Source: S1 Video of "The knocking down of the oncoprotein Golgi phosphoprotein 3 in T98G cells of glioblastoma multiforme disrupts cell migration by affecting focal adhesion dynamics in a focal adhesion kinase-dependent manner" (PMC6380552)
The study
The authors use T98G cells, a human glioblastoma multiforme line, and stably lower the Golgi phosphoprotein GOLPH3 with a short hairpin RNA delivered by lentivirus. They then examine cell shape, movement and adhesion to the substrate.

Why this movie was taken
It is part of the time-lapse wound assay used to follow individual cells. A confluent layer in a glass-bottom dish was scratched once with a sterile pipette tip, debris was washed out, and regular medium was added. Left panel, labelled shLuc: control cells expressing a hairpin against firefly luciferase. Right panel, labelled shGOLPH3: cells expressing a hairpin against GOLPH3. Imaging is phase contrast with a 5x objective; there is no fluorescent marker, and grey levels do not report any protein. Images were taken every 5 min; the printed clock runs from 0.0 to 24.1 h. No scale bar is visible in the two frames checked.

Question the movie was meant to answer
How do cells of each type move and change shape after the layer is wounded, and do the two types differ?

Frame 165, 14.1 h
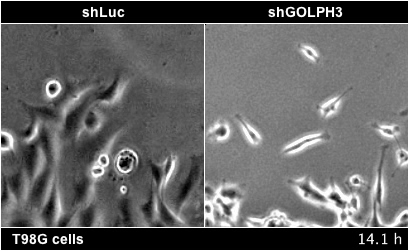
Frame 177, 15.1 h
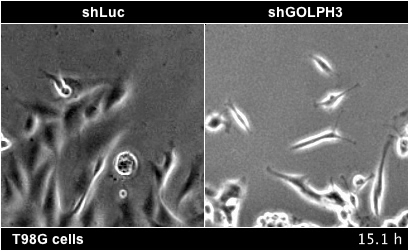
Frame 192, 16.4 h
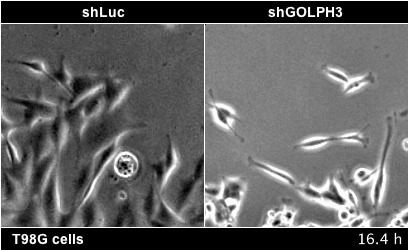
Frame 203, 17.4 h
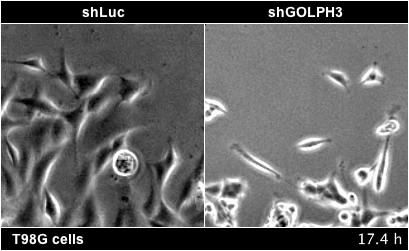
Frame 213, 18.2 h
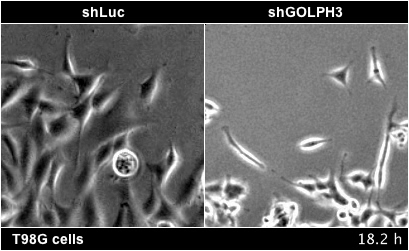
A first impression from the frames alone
One depleted cell stays parked as a spindle for many hours, against the unstable-grip picture. Seen: the packed pair occupies nearly one place from about 13.8 h. After it parts near 16.6 h, one member keeps almost the same position, orientation and spindle shape to about 24 h, drifting by only about half a cell length. It shortens clearly only at the end, beside a touching neighbour. Inference: depletion does not make grip fail in every cell. There may be two states, restless prong-switchers and a quiet anchored spindle with little protrusion. Residual GOLPH3, a sticky matrix patch or low contractility could explain the quiet one. The notes called it stable but did not follow how long it stayed.

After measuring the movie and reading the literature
A GOLPH3-depleted cell stays parked for hours
One brain-tumour cell with little GOLPH3 kept nearly the same place, direction and spindle shape for over seven hours while most tracked neighbours wandered; the authors already report that some such cells become stationary, and this very cell appears unmarked in their supplementary figure.

What cannot be tested comes first. This phase-contrast movie carries no measure of GOLPH3, adhesion or contractility, so no cause can be assigned. Separately outlined control cells were not available, so parking cannot be called specific to depletion. The stay is one cell in one field.

The observation holds for that cell. From frame 193 to 281, over seven hours, one spindle stays within 13 px net, about a third of its length. While it stands free its outline overlaps from frame to frame by at least 0.84, which rules out a succession of cells before frame 254. Its median hourly displacement is 1.7 px and its axis turns 1.4 degrees; the other 14 track fragments move 3.7-25.7 px. A dead rounded control cell gives 1.3 px, so the parked cell is near the measurable floor. Field drift is at most 1-2 px where glass marks can be read, up to about frame 216; later drift in the right panel could not be measured directly.

Two details amend the first description. The cell is almost frozen for about 3.4 h and then slides about 10 px while lengthening from about 32 to 46 px. It is not inert: its end knob advances and withdraws, it shortens well before the end, and a left prong appears at frames 269-274. The slide coincides with a neighbour's thread arriving nearby, a single coincidence.

The first reader's modest inference, that not every depleted cell is restless, is correct but already the authors' statement: some depleted cells become stationary. S6 Fig shows this in another cell of the same field, upside down, with the parked spindle unmarked at the top; S5 Fig also contains it.

The stronger inference, two states, is not shown. The parked cell has 35 of 50 quiet hourly windows against 5 of 249 in the rest, yet the S6 cell and three fragments are intermediate, and the cell itself passes from frozen to sliding. Nor does immobility show firm grip: a cell with equal pull at both ends would also stay. I prefer that reading, as an extreme of the authors' stationary behaviour, but the synchrony of the ends was not measured because tip tracking failed. Opposed forces that cancel in glioblastoma cells with unstable adhesions have been modelled elsewhere. A sticky patch, residual GOLPH3 or low general activity remain possible.

Wound end-point and adhesion figures add averages only. S2 Video lasts one hour and cannot test repetition. What remains outside print is small: one cell quieter than the authors' chosen example.

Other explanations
1. Separate quiet anchored state, about 12%. For: extreme of the set, 35/50 quiet windows against 5/249. Against: 1 cell; intermediates (S6 cell 4.9 px/h; fragments 1, 2 and 14 at 3.7-4.2 px/h); the same cell moves from frozen to sliding. Staying put does not itself show firm grip.
2. Sticky patch or trail left by the pair, about 12%. For: it stays where the pair sat. Against: the partner left the same spot at 193 and the cell later slid 10 px. Not excluded.
3. Incomplete knockdown, about 7%. For: mean GOLPH3 signal remains near a quarter of control (S2 Fig). Against: rescued cells are broad with large adhesions (Fig 4C); this one is a thin spindle. Not excluded.
4. Low general activity (sick, or a cell-cycle phase), about 12%. Against sickness: no rounding or blebbing; it lengthens and makes prongs late. Its movement is close to that of a dead cell for part of the time, so low activity cannot be dismissed.
5. Drift, repeats or identity swap as the whole explanation, about 2%.

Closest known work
PMC6380552 (source, opened): nearest; same cells and movie, stationary shGOLPH3 behaviour stated and shown in one cell that turns and re-extends. Left as new: only that a second cell in that field is stiller, with a locked axis (n=1).
PMC4749554 (opened, passages): two interconverting mesenchymal modes in H1299, discontinuous favoured at low adhesion; both modes move, no GOLPH3.
PMC13606977 (opened, passages): glioblastoma cells whose modelled opposing protrusive forces cancel with unstable adhesions; nearest to the mechanism, other cells and substrates.
PMC7136340 (opened, passages): motor-clutch model in glioma channels; no polarity bias gives diffusive movement, not a parked spindle.
PMC7700535 (opened, passages): T98G GOLPH3 knockdown, EGFR; no migration classes seen.
PMC7044427 (opened, search words absent). PMC6301947, PMC2275271 (not opened; abstract opening only): heterogeneous or stationary glioma cells.

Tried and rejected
Automatic tip detection returned lengths of 2.5-8.5 px for a 36-px cell and was discarded; tips were read by eye. A two-class test was not attempted: 15 fragments, some from the same cell. Glass-dot drift control in the left panel became unreadable after about frame 216 as cells covered the dots. Micrometres dropped because scale bars disagree. shLuc comparison of living single cells not made: they stay in contact and cannot be outlined singly, so nothing here shows that parking is specific to depletion.

